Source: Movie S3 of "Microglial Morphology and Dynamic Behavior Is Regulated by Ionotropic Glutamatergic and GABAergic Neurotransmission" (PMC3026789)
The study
The authors film microglia, the resident immune cells of the nervous system, in living flat-mounted retinas explanted from 3- to 8-week-old CX3CR1+/GFP mice, whose microglia carry GFP. They add neurotransmitter agonists or antagonists to the bath and measure the shape of the cells and the movement of their processes.

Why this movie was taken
It follows one representative microglial cell before, during and after superfusion of 150 µM bicuculline, an antagonist of ionotropic GABA-A receptors. Labels in the frames give the phase: "Baseline" (oxygenated Ringer's solution), "Bicuculline" and "Wash" (Ringer's solution again). Single panel; each frame is a confocal Z-stack merged into one image, with the GFP signal shown dark on a white background. Kept at 32°C. Frames are 10 s apart, 150 frames. A clock in seconds is printed; it reads 0 at the start and 540 in the last wash frame, less than 150 frames at 10 s would give, so it may restart with each phase (not certain). Scale bar 20 µm.

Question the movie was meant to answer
Do the shape of the cell and the movement of its processes change when GABA-A receptors are blocked and after the drug is washed out, and if so how?

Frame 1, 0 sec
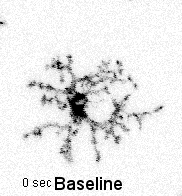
This resting-type microglial cell is one of the retina's resident immune cells, and its CX3CR1-driven GFP fills the cytoplasm, so the signal outlines both soma and arbor. In living retina and brain, such cells keep a fairly stable soma while actin-driven processes extend and retract over seconds to minutes, sampling neurons, synapses and debris; extracellular ATP acting on P2 receptors is one known stimulus for this movement.

The experiment asks whether inhibitory transmission tunes that surveillance. Amacrine and horizontal cells release GABA, and bicuculline will block its GABA-A receptors. The drug could act on microglia directly, if they carry such receptors, or indirectly, by disinhibiting neurons and so raising glutamate and perhaps ATP release.

At baseline the cell is ramified, with a compact soma and branched processes reaching out in nearly every direction, giving it broad coverage of its territory. Several processes end in clumped or swollen tips, probably small lamellar or finely branched endings. Processes also curve around a round unlabelled space beside the soma, probably a neuronal cell body, though a vessel in cross-section is possible. Nothing here suggests an amoeboid, strongly activated cell. One frame cannot show motility, so this arbor is the reference for what follows.

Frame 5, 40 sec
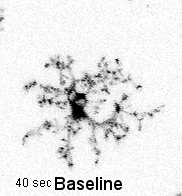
The unstimulated microglial cell is already surveying its surroundings: it holds its soma and main branches in place while remodelling their ends within tens of seconds. One process on the side of the soma away from the round space pushes its swollen tip outward, leaving a faint, probably very thin neck behind it. A process below the soma also lengthens slightly, whereas a short branch beyond the round space draws back into a knob. Two neighbouring branchlets there curve together into a near loop, perhaps wrapping a small unlabelled structure.

Fine strands and spots of GFP-filled cytoplasm now persist across the round space, as though the cell were extending thin processes over its surface, which fits contact with a neuronal cell body but does not prove it.

Local actin assembly and disassembly probably drive these opposing changes. Because extension and retraction coexist, the arbor keeps roughly the same reach, so any bicuculline effect must be judged against this ongoing motility.

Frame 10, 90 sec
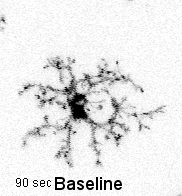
The microglial cell keeps surveying in Ringer's alone, rebuilding its fine endings while its soma and main branches hold position, and its arbor grows on balance. On the side away from the round space, the process with the swollen tip advances further, and its faint neck fills with GFP by 50 sec. This supports a continuous process, with cytoplasm probably flowing in behind the tip. The long process on the opposite side gains short side twigs and a fork on its lower branch, whereas an upper tip thins and fades, probably by retracting.

The near loop opens within about 20 sec and ends as separate, clumped branchlets, so the earlier idea of wrapping now looks like transient probing at most. Around the round space, the knob spreads into a more continuous process along the rim, while the strands across it shift but persist, strengthening the case for sustained contact with a cell-sized structure.

Gains outweigh losses: since the start, summed process length has risen by roughly a fifth and the outline of the territory by about a tenth, probably through independent actin turnover in each branch. An unstimulated cell can therefore enlarge its arbor within 90 sec, which sets a scale for judging GABA-A blockade.

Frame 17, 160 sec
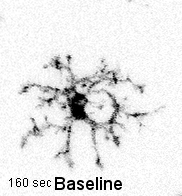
The microglial cell is still surveying before any drug, but it now trims many of its fine twigs while holding its soma, main branches and overall reach. Beyond the round space, the long process loses its side twigs and much of its lower fork, and its shaft thins around one thickened stretch. Cytoplasm from the withdrawn twigs may be pooling there. The nearby branchlets reduce to fewer stubs, and near the upper bushy tip a strand running beside the main branch disappears.

Growth continues elsewhere: the rim process extends along the upper edge of the round space into a smoother arc, supporting lasting contact there, and the lower process opposite sprouts a twig. The earlier advancing swollen tip has stalled, so extension comes in bouts.

Local actin disassembly probably outpaces assembly in many twigs, although slight focus drift could hide some. This simplification precedes bicuculline, so a similar change later could not be credited to GABA-A blockade alone.

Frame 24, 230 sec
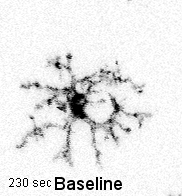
The microglial cell goes on simplifying its arbor in Ringer's alone, although it still puts out a few new branches. Beyond the round space, the long process loses its thin far end but forks again near its tip, and from the rim below it a branch grows out and ends in a compact bulb by about 220 sec. A twig beneath the upper bushy tip lasts only from about 200 to 220 sec before fading, which fits brief, exploratory probing.

Along the round space, GFP-filled cytoplasm gathers into a thick knob while the upper arc thins, so contact there is less stable than the last note implied. Strands from the soma reach across the space and rearrange within tens of seconds. Below the soma, a forked ending fills in like a small lamella, probably through branched actin assembly.

These additions do not make up for the twigs lost: summed process length keeps falling and is now about a fifth below its 90-sec peak, with fewer free endings, while the outer reach changes little. Retraction thus probably outpaces extension at present, and this slow trend will be the background against which the drug acts.

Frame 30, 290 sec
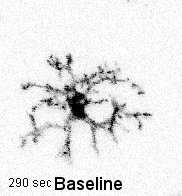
The microglial cell is still surveying in Ringer's alone, redistributing cytoplasm among its branches while its arbor becomes slightly smaller and simpler. The broken strands reaching from the soma across the round space consolidate into a continuous, denser process by about 280 sec, and the knob on the far rim spreads downward into a thick band. Cytoplasm is probably flowing along existing contacts there, which suggests they are being reinforced.

On the opposite side, a short process lengthens and bends while a twig from the neighbouring branch thickens toward it; their tips nearly meet, with no clear fusion. The clump beside the soma loosens meanwhile, perhaps supplying cytoplasm to this growth. The upper bushy tip fans out, and a twig regrows beneath it where an earlier one faded, so the cell probably re-probes the same spot.

Losses outweigh these gains: the bulb-ended branch beyond the rim fades to a trace, and the processes below the soma and below the round space shorten, so the territory draws in a little. Local actin turnover thus reshapes branches independently, with retraction ahead, before GABA-A blockade.

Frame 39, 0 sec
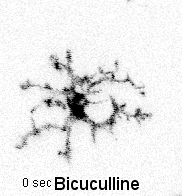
The microglial cell reaches the end of baseline still surveying but with a sparser arbor, so the drug meets a cell that has been slowly simplifying. Since about 100 sec of baseline its summed process length has dropped by roughly a quarter, while its overall reach is only slightly reduced. The clock restarts here after baseline runs to 370 sec, so each phase is timed separately. Bath exchange and tissue penetration take time, so this frame is best read as the starting point for GABA-A blockade, not a response to it.

Contact across the round space weakens: the dense process from the soma thins to a faint strand, so the reinforcement suggested earlier was short-lived. The process below that space shortens by about 320 sec, and the rim's lower extension largely withdraws. Opposite, the two nearly touching tips come to look joined by a thin strand, although overlap in the merged stack could mimic this, while cytoplasm gathers again in the clump nearer the soma.

Elsewhere, the lower outer process lengthens and the long process beyond the rim ends in a bushier tip, probably through local actin assembly. The soma holds its place.

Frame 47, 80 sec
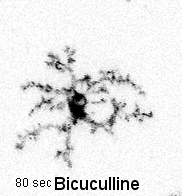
About a minute into bicuculline, the microglial cell keeps its reach but begins to remodel many endings into short, clumped branchlets. The slow loss of process length that ran through baseline continues to about 60 to 70 sec and then stops, with the first upturn at 80 sec. The upper process flares at its tip, the bushy tip beside it spreads, and the lowest process forks more widely. Local branched-actin assembly could do this. Such shifts also occurred in baseline, so a drug effect is not yet separable, though the turn comes when the drug could be reaching the cell.

The pale, GFP-poor patch at the soma's edge facing the round space, present as a slit since the start of baseline, looks rounder and more clearly ringed by 70 to 80 sec. It could be an organelle-rich zone, a vacuole, or a fold around a neighbouring structure. A smaller ring appears in the bushy tip by 80 sec.

The two apparently joined tips separate by about 50 sec, which argues against fusion. Twigs above the arc and below the round space withdraw, while a strand across that space gathers into a clump, so gains and losses still coexist.

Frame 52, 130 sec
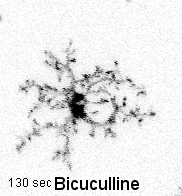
The microglial cell now extends many fine twigs from existing branches, reversing the decline of baseline: in the 50 sec to 130 sec of bicuculline its summed process length rises by about a third, while its overall reach grows only slightly. The upper process lengthens into a thin tip, a twig grows beneath the bushy ending by 110 to 120 sec, and a thin spike with a bulbous tip rises from the outer arc by 130 sec. Between the branches opposite the round space, new twigs narrow the gap. Local actin assembly probably drives this. The abrupt turn after minutes of trimming fits an early response to GABA-A blockade, but baseline opened with a smaller bout of growth, and scan jitter may exaggerate the feathery edges.

Across the round space, the cell rebuilds a continuous strand from soma to clump, and another follows its upper rim by 100 to 110 sec, renewing contact.

The soma's pale patch now looks like a notch open toward that space, so a fold or cup is as plausible as a closed vacuole; the smaller ring in the bushy tip is lost.

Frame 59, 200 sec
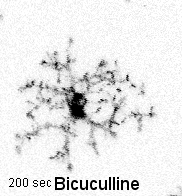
About three minutes into bicuculline, the microglial cell is lengthening selected branches while keeping its overall layout, so its reach grows modestly and its summed process length now matches or slightly exceeds the highest baseline value. The clearest gain is the process below the round space: its stub broadens into a fan-like ending by about 160 to 190 sec, then narrows into a longer, pointed process by 200 sec. This probably reflects a lamellar actin front giving way to a finer extension. A branch above the arc also advances with a bulbous tip, and the long process beyond the rim drops a new side branch by 190 sec while losing twigs nearer the soma.

Contact across the round space thins again, as the strand from the soma breaks up and its upper-rim companion fragments into spots.

The soma's pale patch looks ringed again from 140 sec, though so thin a rim is too finely resolved here to tell a vacuole from a cup.

Growth now outweighs loss, consistent with a GABA-A blockade effect, but one cell's bout cannot establish it.

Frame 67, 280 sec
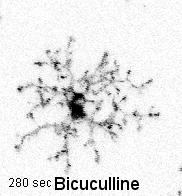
Nearly five minutes into bicuculline, the microglial cell is pushing out several processes at once while clearing fine twigs near the soma, so its arbor becomes more extended and open and its territory exceeds anything seen at baseline. The bulb-tipped branch above the arc lengthens almost continuously. The broken outer arc fills in and, from about 250 sec, advances as a thin process that turns outward, and the pointed process below the round space also lengthens. Local actin polymerization at the tips, with cytoplasm drawn from withdrawn twigs, probably supports this. Opposite the round space, diffuse twigs condense into a clearer branch, and the lowest-lying long process loses its forked end for a single tip.

The soma's pale patch opens toward the round space by 270 to 280 sec, and a strand now leaves from its edge, so its nature stays open.

Outward growth across several branches fits GABA-A blockade better than the earlier single-branch gains. In other retinal work AMPA/kainate receptor activity extends microglial processes largely through released ATP, and glutamatergic or GABAergic agonists gave no detectable currents in microglia (PMC4717304), which favours an effect through disinhibited neurons; this movie cannot show the route.

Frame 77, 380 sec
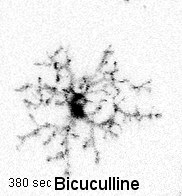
About six minutes into bicuculline, the microglial cell holds its arbor at the largest size so far, redistributing growth within it rather than adding reach everywhere. Its summed process length peaks at about 330 sec, half again or more above its value when the drug began, and its outlined territory stays nearly a fifth beyond the widest seen at baseline. Within that plateau, the uppermost process fades and shortens from about 310 sec, and the bulb-tipped side twig on the outer arc is lost by 330 sec. Meanwhile the branch above the round space pushes out a thin tip by 360 sec, and a twig grows down from the clump beside the shortening process.

Below the soma, a diffuse, probably lamellar patch gives way to a slender twig by about 350 sec, again suggesting that broad actin fronts resolve into finer extensions. The long process beyond the rim regains continuity with the rim, probably as cytoplasm refills its thin neck. A broken strand curves across the round space again, so probing there continues.

A plateau lasting minutes across many branches is unlike the shorter growth bout of baseline and supports a real enlargement during GABA-A blockade, although one cell without a vehicle control cannot exclude drift. The soma's pale patch persists.

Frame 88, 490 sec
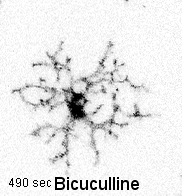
By about eight minutes into bicuculline, the microglial cell trims side twigs and gathers its cytoplasm into fewer, smoother branches, so the enlarged arbor starts to simplify while the soma stays in place. Opposite the round space, two neighbouring branches meet at their outer ends by about 440 to 450 sec, and the twigs between them clear, leaving a loop that persists to 490 sec. The loop may outline another cell-sized structure, although overlap in the merged stack could mimic closure. A smaller ring opens at the base of the processes above the soma.

The long outer process below the loop draws back steadily from about 420 sec, while the process below the round space loses its side branch. Beyond the rim, the long process thins at its end and piles cytoplasm midway, as in baseline trimming. The upper processes lengthen slightly.

Net actin disassembly in many twigs is probable. The territory stays at its widest until about 450 sec and then begins to fall although the drug is still in the bath, so the enlargement lasts a few minutes and then wanes; desensitization, depletion of a neuronal signal or ordinary drift could each do this. Process length remains well above its value at drug onset. The soma's pale patch persists.

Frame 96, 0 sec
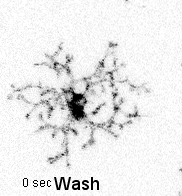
The microglial cell ends bicuculline by re-branching near its soma while its outer territory shrinks to about its baseline size, all before washout begins. The loop opposite the round space loosens into separately ending branches, and fine twigs refill the area between it and the soma from about 530 to 540 sec. One twig then grows down from its lower arm to a small knob. The loop was therefore probably transient contact rather than stable enclosure.

Below the round space, the long process draws back while a bulb-tipped side branch appears by 520 sec, leaving a shorter fork; cytoplasm from the withdrawn tip may feed that branch. The long process beyond the rim also loses much of its outer end. The uppermost process flares at its end, and the far rim fills into a more continuous process. Within the space, a strand reaches the soma around 560 sec, then breaks into a thicker fragment.

The cell thus stays more finely branched than when the drug began, but its wide reach has not lasted through the drug. The soma's pale patch and the ring above it persist. Bicuculline probably still lingers in the tissue, so this frame is the reference for recovery, not washout itself.

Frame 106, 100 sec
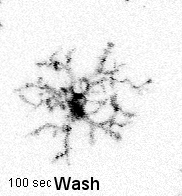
In the first 100 sec of washout, the microglial cell again trims side twigs and smooths its branches, losing process length while the soma and overall territory hold. The fork below the round space loses its side branch by about 70 sec and fades to a short stub, and the lower arm opposite the space drops its descending twigs. The outer process continuing from the arc resolves its diffuse, branched end into one sinuous process with a compact tip, and the lower process on the opposite side extends outward, so actin loss in twigs is probably paired with cytoplasm moving into fewer branches. The long process beyond the rim, by contrast, loses its thin end within about 20 sec and stays short.

Across the round space, the thick fragment reconnects to the soma by 20 to 30 sec, then thins to a delicate arc, while the far rim breaks midway.

Opposite it, the two branches nearly enclose a space again, suggesting repeated probing there. Because similar trimming occurred before and during GABA-A blockade, it cannot yet be read as recovery. The soma's pale patch persists.

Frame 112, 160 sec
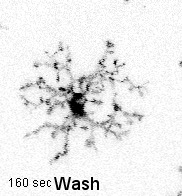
The microglial cell goes back to sprouting fine branches, regaining a little of the process length it lost early in washout. From the clump in the upper arbor, a twig grows toward the soma from about 120 sec and ends in a knob by 150 sec. The stub below the round space swells into a small fan by 130 to 140 sec, then puts out a thin spike, again suggesting that a branched-actin front gives way to a finer extension. The process beyond the rim lengthens again, and the sinuous outer process continuing from the arc trades its compact tip for forked twigs.

Losses continue alongside: the lowest process drops one arm of its fork, and the near-enclosure opposite the space reopens, confirming brief probing.

Across the round space, the delicate arc dissolves by about 130 sec, and a short, thick spike leaves the soma there by 150 sec, so contact is renewed by a new process.

The arbor remains smaller than at the height of the bicuculline response, so this sprouting looks like ordinary surveillance on a reduced arbor. Some drug may still remain, and the soma's pale patch persists.

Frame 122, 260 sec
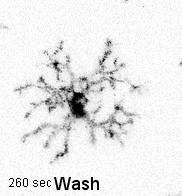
About four minutes into washout, the microglial cell draws several diffuse endings into slender processes and lengthens some of them, while its soma and territory hold. The fan below the round space persists to about 240 sec, then narrows into one straight process by 260 sec. A fuzzy patch below the soma likewise becomes a thin process, so branched-actin fronts probably resolve into finer extensions again. Opposite the round space, the upper arm advances outward by about 210 to 230 sec and a diffuse mesh of twigs fills in near the soma, while the upper clump loses its outward side arm after 240 sec.

Across the round space, the new spike forks and curves back toward the lower soma, then loses its visible stalk, leaving what looks like an isolated fragment, so this contact was also brief. Beyond the rim, branches now surround a small gap, possibly a new probing site.

This regrowth is a smaller version of the one under bicuculline: process length rises to a brief crest near 240 sec and the territory barely widens, both staying well below the drug-phase maximum. Modest growth therefore needs no drug, but the larger, minutes-long expansion occurred only during GABA-A blockade. The soma's pale patch persists.

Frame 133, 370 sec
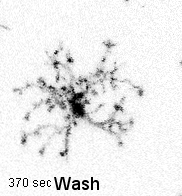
The microglial cell draws several processes into thin shafts with swollen tips, changing branch form more than reach about six minutes into washout. The uppermost process flares into a compact head by 330 sec as its shaft thins, and the outer rim process gains a bulb at the same time. The lower processes opposite the round space end in knobs too, so cytoplasm is probably moving into tips while shafts lose volume. Because bulb-tipped endings also appeared in baseline, they are not evidence of recovery from GABA-A blockade.

The straight process below the round space withdraws completely between 280 and 330 sec, so the slender form it had just adopted did not stabilize it. The lowest process loses its bent end, and a spike beyond its bulb lengthens to 350 sec, then shortens.

Across the space, the fragment I called isolated is rejoined to the soma by a faint thread at 310 sec, so a very thin neck probably persisted.

The soma's pale compartment narrows to a cleft by 370 sec, leaving vacuole or cup undecided.

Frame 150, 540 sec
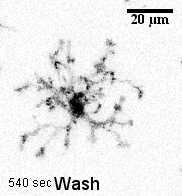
The microglial cell ends washout still ramified and still surveying, trading old endings for new ones while its soma and territory hold. On the upper side away from the round space, two neighbouring knobbed branches send thin extensions outward by about 480 sec. From the band below the round space, a new process appears around 480 sec and widens into a diffuse ending by 540 sec, probably a branched-actin front. Opposite, a long process thins and largely fades, and the lowest process shortens after 480 sec.

A process probing the upper part of the round space condenses into a knob by 480 sec, then disperses. Beyond the rim, the branches around the small gap separate, so that was brief probing too. The soma's pale patch stays visible to about 520 sec and is indistinct only in the last frame or two.

Across the phases the cell shows a large but temporary expansion: process length and territory rise above baseline within minutes of bicuculline, the territory shrinks back while the drug is still present, and process length drifts down through washout to near its late-baseline level. Some GFP fading may exaggerate the final loss. Turnover itself continues throughout, so the drug changes the size of the arbor more visibly than the pace of each process.

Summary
This retinal microglial cell surveys its territory by anchoring its soma and major branches while growing and withdrawing fine processes, probably through local actin assembly and cytoplasmic flow. The printed clock restarts with each phase. In Ringer's alone, the cell adds process length for about 90 sec, then slowly simplifies, losing roughly a quarter of it by 370 sec.

Under bicuculline the decline continues to about 60–70 sec and then reverses sharply. The cell sprouts fine twigs by 130 sec, lengthens several processes by 280 sec, and holds its largest arbor from about 280 to 450 sec. Its territory then shrinks to about baseline size by 510 sec, with the drug still present, although the arbor stays more finely branched than at drug onset.

In washout, the cell trims by 100 sec, sprouts modestly to about 240 sec, then loses process length to near its late-baseline level. At 540 sec it remains ramified, with upper branches reaching about 6 µm farther than at baseline and the process beyond the rim shorter. Throughout, it keeps processes around a round unlabelled space, probably a neuron. No amoeboid change appears.

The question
For shape, the movie gives a positive but single-cell answer: the arbor enlarges during GABA-A blockade. Summed process length rises by roughly half from its value at drug onset, to 10–20% above the best baseline level, and the outlined territory rises by about a quarter, to nearly a fifth beyond its baseline maximum. The cell's GFP dims slowly meanwhile, so brightening does not explain this. Cells in the companion movies vary by only about 10–15% in process length during their own baselines; in those movies AMPA expands the arbor and NBQX shrinks it.

Reversal is partial and hard to assign. Territory falls back before the wash starts, and process length falls further during it, so recovery from the drug, waning of the response and drift are not separated. The baseline decline just before the drug also makes the rise look larger.

For movement, processes turn over in all phases. The area gained and lost every 10 sec is somewhat greater under bicuculline, but mainly because there is more process edge; turnover per length of edge does not clearly change, though the same measure roughly halves under NBQX. Tip speeds measured across cells could still reveal a modest effect. A later review reports that, in retinal explants, bicuculline increased both process size and velocity, whereas GABA antagonists on the living cortex had no effect (PMC4717304). The movie cannot separate direct from neuron-mediated action; vehicle-only controls and bicuculline combined with NBQX or an ATP-pathway blocker would help.

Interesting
1. The arbor's expansion wanes within the drug phase, from about 450 sec. This could reflect exhaustion or desensitization of an excitatory or ATP signal released by disinhibited neurons, or simply drift. I am confident of the timing in this cell and not of the cause; longer drug exposures with neuronal calcium and extracellular ATP imaging would test it.

2. The soma carries a GFP-poor patch facing the round space. It is present from the first baseline frame to about 520 sec of washout, so it is not induced by the drug, and its persistence for about 25 minutes makes a passing macropinosome unlikely. It could be an organelle-rich zone, a long-lived vacuole or a fold around a neighbouring structure; membrane and lysosome labels in unmerged stacks would tell.

3. Processes repeatedly contact the round space, roughly 12 µm wide, although individual strands last only tens of seconds to minutes. This could be sustained monitoring of one neuron through replaceable contacts. I am fairly confident of repeated probing, less so of the target. Neuronal and vessel labels, with calcium imaging, could identify it and test whether activity guides contact.

4. Broad endings narrow into slender processes below the round space, at 160–200 sec of bicuculline and 240–260 sec of washout. This suggests a switch from branched to bundled actin. The shape change is moderately certain, the mechanism speculative; F-actin reporters with Arp2/3 or formin inhibitors would test it.

